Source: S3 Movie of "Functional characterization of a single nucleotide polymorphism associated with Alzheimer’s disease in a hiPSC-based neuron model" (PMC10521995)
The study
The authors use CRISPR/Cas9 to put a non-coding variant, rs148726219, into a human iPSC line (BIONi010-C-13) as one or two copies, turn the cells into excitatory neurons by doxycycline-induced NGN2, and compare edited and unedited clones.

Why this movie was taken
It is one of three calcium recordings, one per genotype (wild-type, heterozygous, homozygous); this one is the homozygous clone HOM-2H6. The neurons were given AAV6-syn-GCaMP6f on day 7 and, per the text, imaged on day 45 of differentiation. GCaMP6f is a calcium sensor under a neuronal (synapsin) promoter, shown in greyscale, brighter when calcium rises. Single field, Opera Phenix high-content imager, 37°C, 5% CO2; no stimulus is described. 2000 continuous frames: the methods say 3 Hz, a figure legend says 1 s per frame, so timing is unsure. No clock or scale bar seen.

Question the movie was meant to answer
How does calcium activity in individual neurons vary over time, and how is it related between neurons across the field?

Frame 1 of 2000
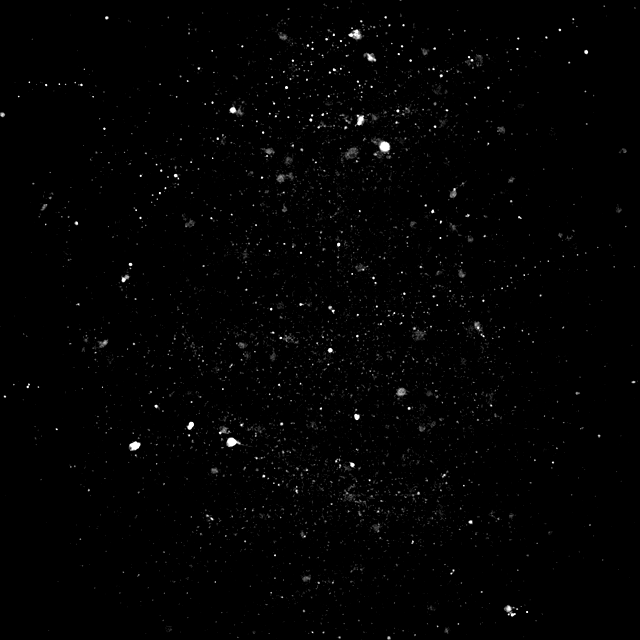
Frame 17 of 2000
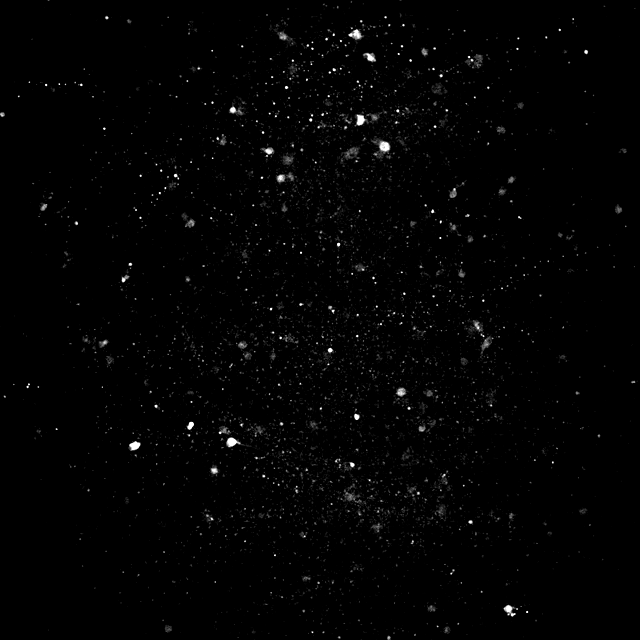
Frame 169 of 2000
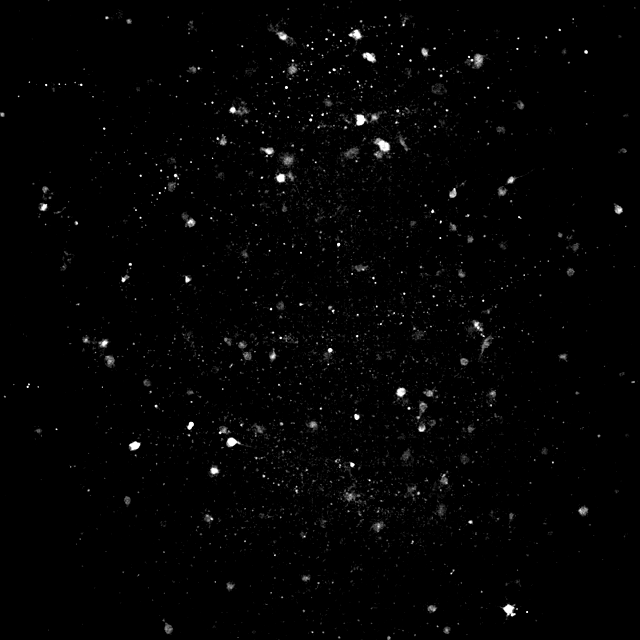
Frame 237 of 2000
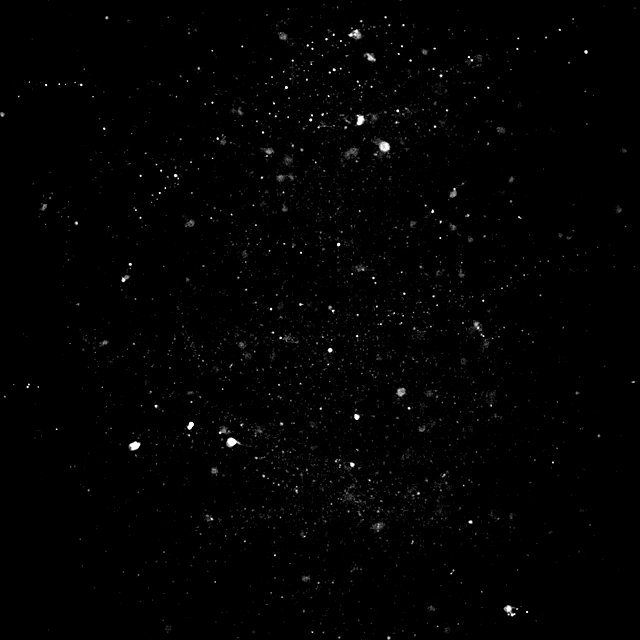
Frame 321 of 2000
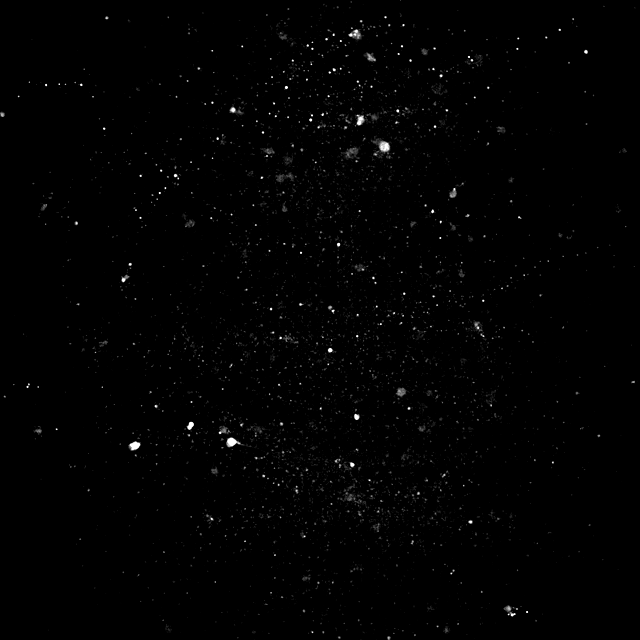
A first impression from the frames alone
A single body toggles between two calcium levels, and its switch-ons follow network bursts. Most somata give one- or two-image transients, but this body jumps to a steady bright level, holds it for roughly 16 to 72 file frames, and drops back. It holds through some bursts and misses others. The notes count 23 of 27 switch-ons in or just after a burst, about twice chance, with no preferred time for switching off. It stays in one place, and neighbouring puncta do not change, so drift, focus or lamp changes are poor explanations. A depolarised or store-dependent calcium plateau started by synaptic input would make this a bistable element among transient-firing neurons. Cell identity is unproven: it could be a bleb, a damaged cell, or a bouton cluster with poor calcium clearance. The onset at 1633 came before its burst, so network input is not strictly required.

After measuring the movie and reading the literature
A two-level calcium cell tipped by network bursts
In one culture of human neurons, one small body flipped between low and high calcium in 27 long square-shaped episodes, 22 of them starting at or just after a shared network flash and none soon after the last episode ended; a similar, slower body in the unedited culture was not clearly tied to network flashes.

Two limits first. There is no voltage, drug or structural label, so mechanism and cell identity are untested; and burst-triggering, clear in this one body, did not repeat convincingly in the only similar one.

Most neurons in this homozygous NGN2 culture brighten for one or two images in shared bursts. One compact body beside a diffuse soma jumps to high calcium within about an image, stays for 5-18 images and falls within one or two, 27 times. Two levels persist in unclipped rim pixels, the position is fixed, and the rest of the field does not follow it. The observation is real.

The proposed bistable element switched on by bursts needs refining. Of 27 onsets, 22 fall on or one image after a burst, against 11.4 expected for the same rest times; three burst thresholds each give p=0.0002. The coupling depends on that one-image lag: a same-or-next-image window gives chance. Five onsets lack a burst. Bursts in the first three images after switch-off never restarted it (0/13), and after six or more mostly did (20/24). Switch-offs ignore bursts. This looks like an excitable oscillator with a recovery period. Failed bursts leave at most a rise of about 2 grey levels (n=13), which may be a weak response or spill from the soma. The soma follows bursts and not the body's plateau.

The wild-type movie has one similar body, larger and soma-shaped, with 11 plateaus every 36-52 images. Its coupling is 5/10 onsets against 3.6 expected (p=0.06; 0.38 and 0.016 at other thresholds), so a clock suffices. None met the criteria in the heterozygote. So this is 2 bodies in 3 movies, and it says nothing about genotype beyond not requiring the edit.

Heterozygote bursts match the S18 raster, so file frames are recording frames. At 3 Hz plateaus last about 7-24 s; at 1 s per frame, three times longer.

The paper does not describe this. S18 maps both bodies as functional neurons, and its top wild-type raster row has ticks at 10 of 11 plateau onsets, so long plateaus appear as brief events. The homozygous row is uncertain.

Nearest known are layer 6b slow bursters, including two cells with 8.5-35 s bursts; evoked calcium plateaus and store-driven oscillations are also known. What is left as new is the rest-gated burst coupling in one human body: a new case of a known kind. TTX, glutamate-receptor and L-type block, store depletion and a structural label would separate the remaining explanations.

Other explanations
1. Focus, drift or lamp: under 2%. On-state centroid fixed to about 0.1 px; neighbours do not follow.
2. Display clipping of a graded signal: about 5%. Unclipped rim pixels show two levels.
3. Bleb, bouton cluster or damaged cell: about 20%. For: HOM body small (27 px above 100 grey), beside a diffuse soma. Against: calcium falls in 1-2 images after plateaus of 5-18, so poor clearance is unlikely; 27 similar cycles; neighbour's signal independent.
4. Pure clock coinciding with bursts: about 10% in HOM (against: elapsed-time and permutation tests at three thresholds); the leading reading in WT (period CV 0.135).
5. Sustained high-rate firing under summed input rather than an intrinsic plateau: cannot be separated from calcium alone. Sensor saturation could hide burst responses during the plateau.
6. Variant effect: not supported; a similar body is in WT, one field per genotype.

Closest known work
Nearest opened: PMC4908144 (passages), mouse cortical layer 6b slow bursters: intrinsic bursts, plateau potentials, some (5/30) with added synaptic bursts; two unanalysed cells had 8.5-35 s bursts at 0.01-0.03 Hz, near the timing here at 3 Hz. Left as new: a human NGN2 culture, a calcium plateau, and the burst-onset coupling gated by rest, in one body.
PMC10673841 (passages): cultured cortical neurons with calcium plateaus of about 42 s via mechanosensitive and L-type channels; mechanically evoked, not recurrent.
PMC11452489 (passages): plateau depolarisations dominate calcium transients in cultured neurons; 0.2-2 s, network-correlated.
PMC6927941 (passages): striatal store-driven oscillations up to 300 s, about 0.001 Hz, under TTX; no burst triggering.
Not opened, title and opening only: PMC4584246 (zebrafish Purkinje bistability, AMPA-triggered bursts); PMC12745381 and PMC10046961 (human iPSC-neuron synchronous oscillation assays).
I found no report of this form in NGN2 cultures, but the search covered PMC titles and abstracts only.

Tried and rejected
Drift or focus, repeated images, and clipping as the source of two levels. Offsets triggered by bursts: no. Body as part of the adjacent soma's signal: no. Genotype specificity: not supported. Burst coupling in the WT body: tested at three thresholds, not robust (p=0.38, 0.06, 0.016); earlier WT tests ranged p=0.015-0.2 and about 0.02. My first statement that failed bursts leave no visible rise was too strong: about 2 grey levels, 2 SEM. The 'same or next image' window gives chance. HET candidates inspected: ordinary transients or weak slow fluctuation.

